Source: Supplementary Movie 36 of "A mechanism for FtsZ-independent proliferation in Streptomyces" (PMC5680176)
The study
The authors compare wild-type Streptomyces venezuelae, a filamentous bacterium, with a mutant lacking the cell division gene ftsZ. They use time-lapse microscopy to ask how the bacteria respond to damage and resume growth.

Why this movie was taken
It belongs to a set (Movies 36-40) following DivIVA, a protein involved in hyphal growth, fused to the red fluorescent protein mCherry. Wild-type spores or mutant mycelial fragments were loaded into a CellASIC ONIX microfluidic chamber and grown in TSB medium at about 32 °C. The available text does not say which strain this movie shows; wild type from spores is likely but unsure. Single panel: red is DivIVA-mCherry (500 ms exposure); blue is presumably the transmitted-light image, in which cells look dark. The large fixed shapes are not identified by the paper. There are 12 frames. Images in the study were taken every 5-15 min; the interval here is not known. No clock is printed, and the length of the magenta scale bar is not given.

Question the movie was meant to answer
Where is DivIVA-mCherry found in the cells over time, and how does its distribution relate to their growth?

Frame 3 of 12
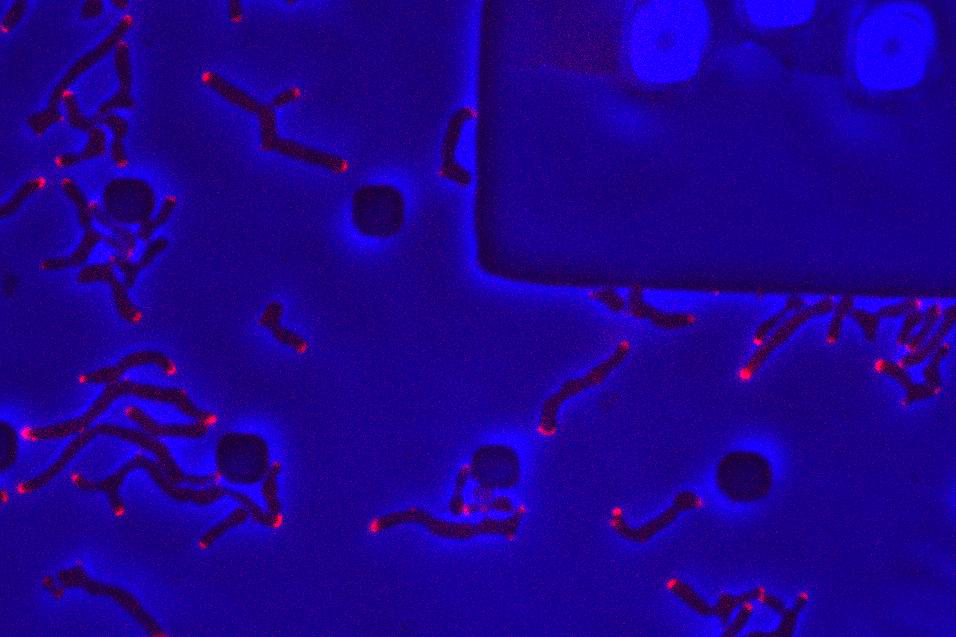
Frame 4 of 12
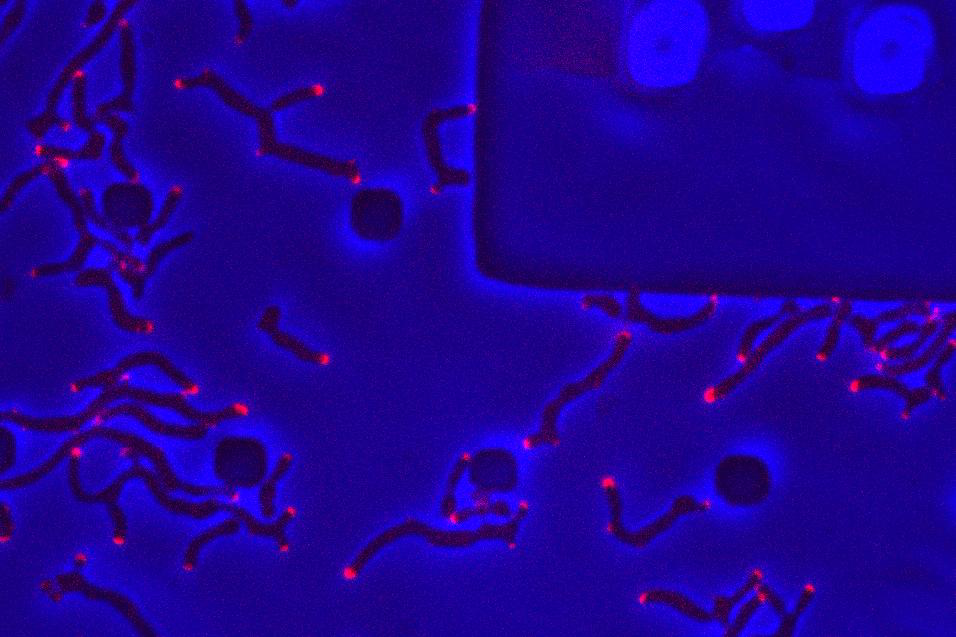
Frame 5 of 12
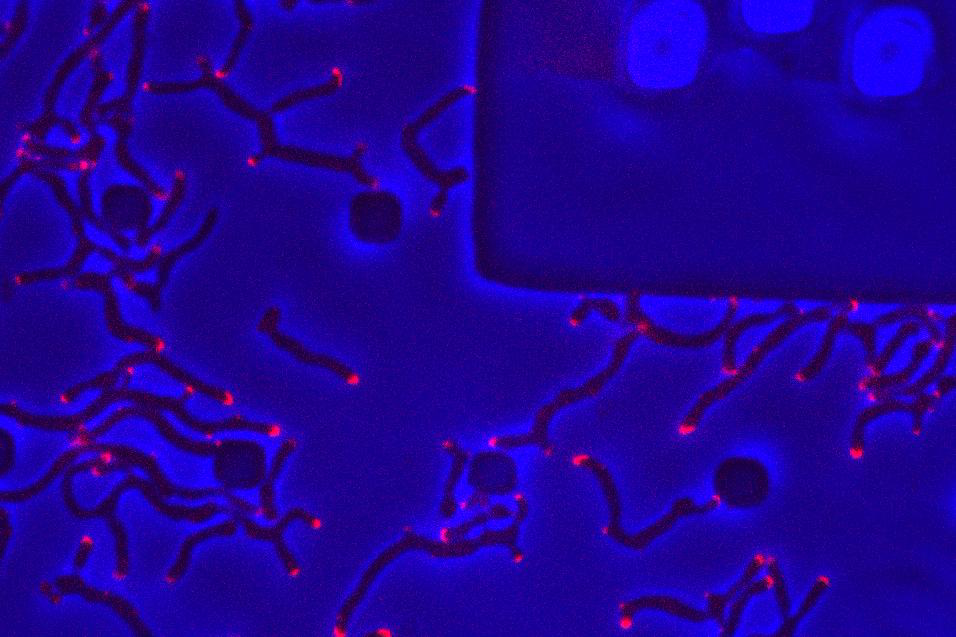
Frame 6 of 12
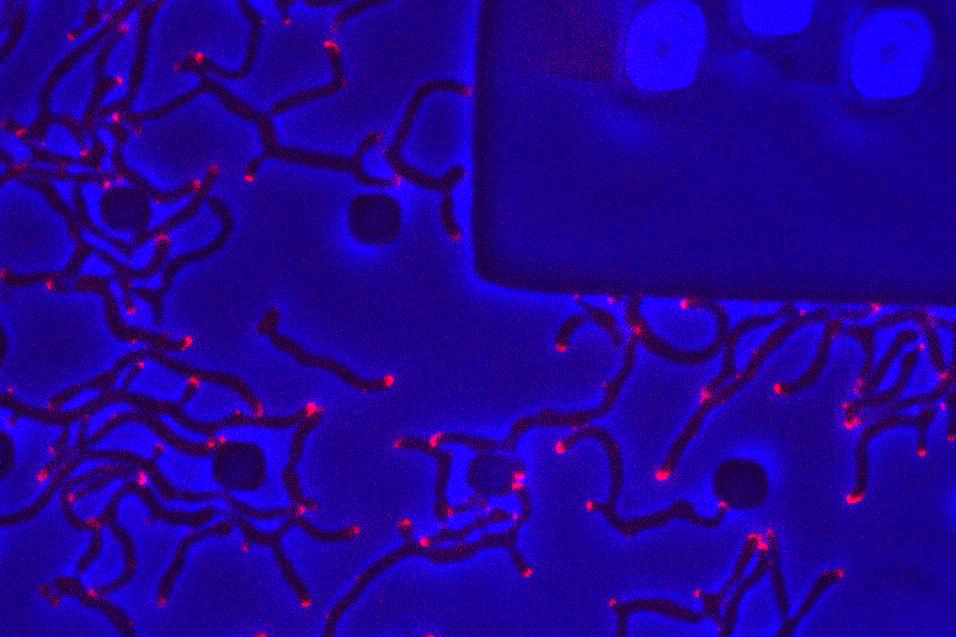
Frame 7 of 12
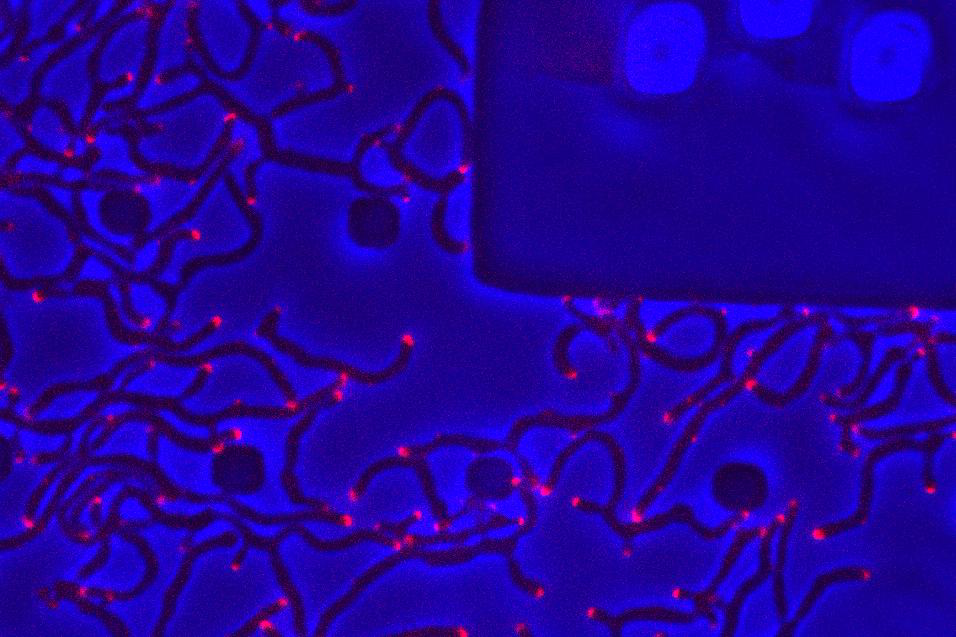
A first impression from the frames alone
A hypha lengthens with almost no DivIVA-mCherry focus at its end. Frames: this hypha lengthens clearly in frames 3-5. Its end has no distinct cap although the hypha is sharp and a nearby tip is bright. It then bows strongly with its end against a neighbour. Established: DivIVA normally marks growing Streptomyces apices. Inference: growth may continue with very little DivIVA, labelled protein may be unusually low in this tip, or the shaft may be pushed outward by growth from a pole hidden near the pillar. The last option would make the unmarked end a passive end instead of an active tip. It is the clearest local exception to the main pattern.

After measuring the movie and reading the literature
One growing filament carries no clear red label
Among bacterial filaments that nearly all have a glowing red tip, one branched cell keeps growing with no clear red spot, most simply because that cell makes little of the red tag rather than because it grows without the growth protein.

Streptomyces hyphae grow at their tips, where DivIVA gathers. In this movie of wild-type spores carrying DivIVA-mCherry, most growing tips have a red cap. The reader noticed one that does not.

What is not tested comes first. Nothing here shows whether this cell carries or expresses the tagged gene, and untagged DivIVA cannot be seen. There is no z-stack, wall label or fate after frame 8. Everything below concerns one cell in one movie.

The observation holds. The hypha lengthens from 45 to 177 px over four 15-minute steps, not visibly slower than labelled foci, which move a median of 15-18 px per frame by a different measure. Its tip reads 5-12 counts in frames 3-6. Among segments left after removing pillars, it is the only one with a red peak of 15 or less: 1 of 41 in frame 3 and 1 of 43 in frame 4. Nearby caps are bright in the same frames, so field-wide bleaching or defocus does not explain it.

The body is faint too. The distal shaft reads 1.9-3.7 counts against 6-16 in chosen labelled hyphae, the lower arm of the same Y is dark, and the cell looks dark in frame 1. One measurement speaks against leaning on this: in frame 4, two segments with bright foci had shafts as faint, 2.0 and 3.5. The frame 4 tip, at 11.6, also slightly exceeds background. A weak cap or tip-specific low label therefore remains possible.

The simplest explanation, inferred at about 60%, is a cell that makes little tagged protein. The tag was added on pSS204, a derivative of which sits at a phage attachment site, so native divIVA should remain. Plasmid loss without selection is known for the phiC31 system, in about 4.5% of spores, but not for phiBT1. Poor expression or a stray spore would look the same.

The passive-end idea is poorly supported. A bend near the base keeps its distance from the junction while the part beyond it grows from about 40 to 145 px, although a bend is not a painted mark.

None of five other movies showed a second lone dark cell, but only Movie 37, and weakly Movie 41, could test it. Movie 41 shows whole-field fading while hyphae extend.

Fig. 4a shows this hypha without comment. The nearest paper opened, PMC3297577, reports that tips always contain a large focus. What is left is a small caution about cells with little reporter, not an exception to tip growth.

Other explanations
1. Tagged DivIVA low or dim at this tip only, cell otherwise normally labelled (about 15%). For: low shaft haze also occurs in two segments with bright foci; frame 4 tip slightly above background. Against: the second arm is dark too.
2. Tip out of the focal plane (about 8%). For: single plane, no z-stack. Against: outline sharp in frames 4-6 and nearby foci bright.
3. Passive end pushed by a hidden pole (about 5%). For: the whole Y shifts about 10 px per frame. Against: length is added beyond the bend, which is not a material mark, so this is strong but not final.
4. Bleaching or video compression (about 4%). Against: nearby foci stay bright. Compression can hide a few counts, not an 80-count cap.
5. Real growth with very little total DivIVA, tagged and untagged (about 5%). Untested; against it, deletion of divIVA is lethal.
About 3% is left for causes not listed.

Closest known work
Nearest opened: PMC3297577. S. coelicolor DivIVA-EGFP: the tip "always contains a large DivIVA focus", deletion is lethal, and only sufficiently large and intense foci are visible. Same marker and growth mode; differs in species and tag, and no reporter-negative cell appears in the passages read.
PMC11784100 (opened): a phiC31-integrated plasmid is lost without selection, about 4.5% of S. lividans spores. A possible route only; it says in vivo excision by phiBT1 has not been reported.
PMC11571769 (opened): a pSS204 derivative at attB-PhiBT1 in S. venezuelae, DivIVA-mCherry at growing tips.
PMC7968930 (opened): no match for the search words.
PMC12585849 (abstract opening only): DivIVA domains for walled growth.
Left as new: only one more example of a cell with no clear reporter signal, unremarked in Fig. 4a.

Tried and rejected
Free-end counting was swamped by skeleton spurs and pillar edges, so no fraction of unlabelled tips is given; the segment counts of a check are used. The frame 5 list was cut off and gives no total. Chosen segments in a check were partly off the hypha (blue about 138) for both dark and labelled cells. The late focus-less object in Movie 38 is the pillar. Movies 39 and 40 were measured but not viewed frame by frame. Movie 41 fading is field-wide: missing red does not mean a missing growth site. The red rise at about 144 px in the frame 7 trace was set aside because a neighbour's focus lies beside it.

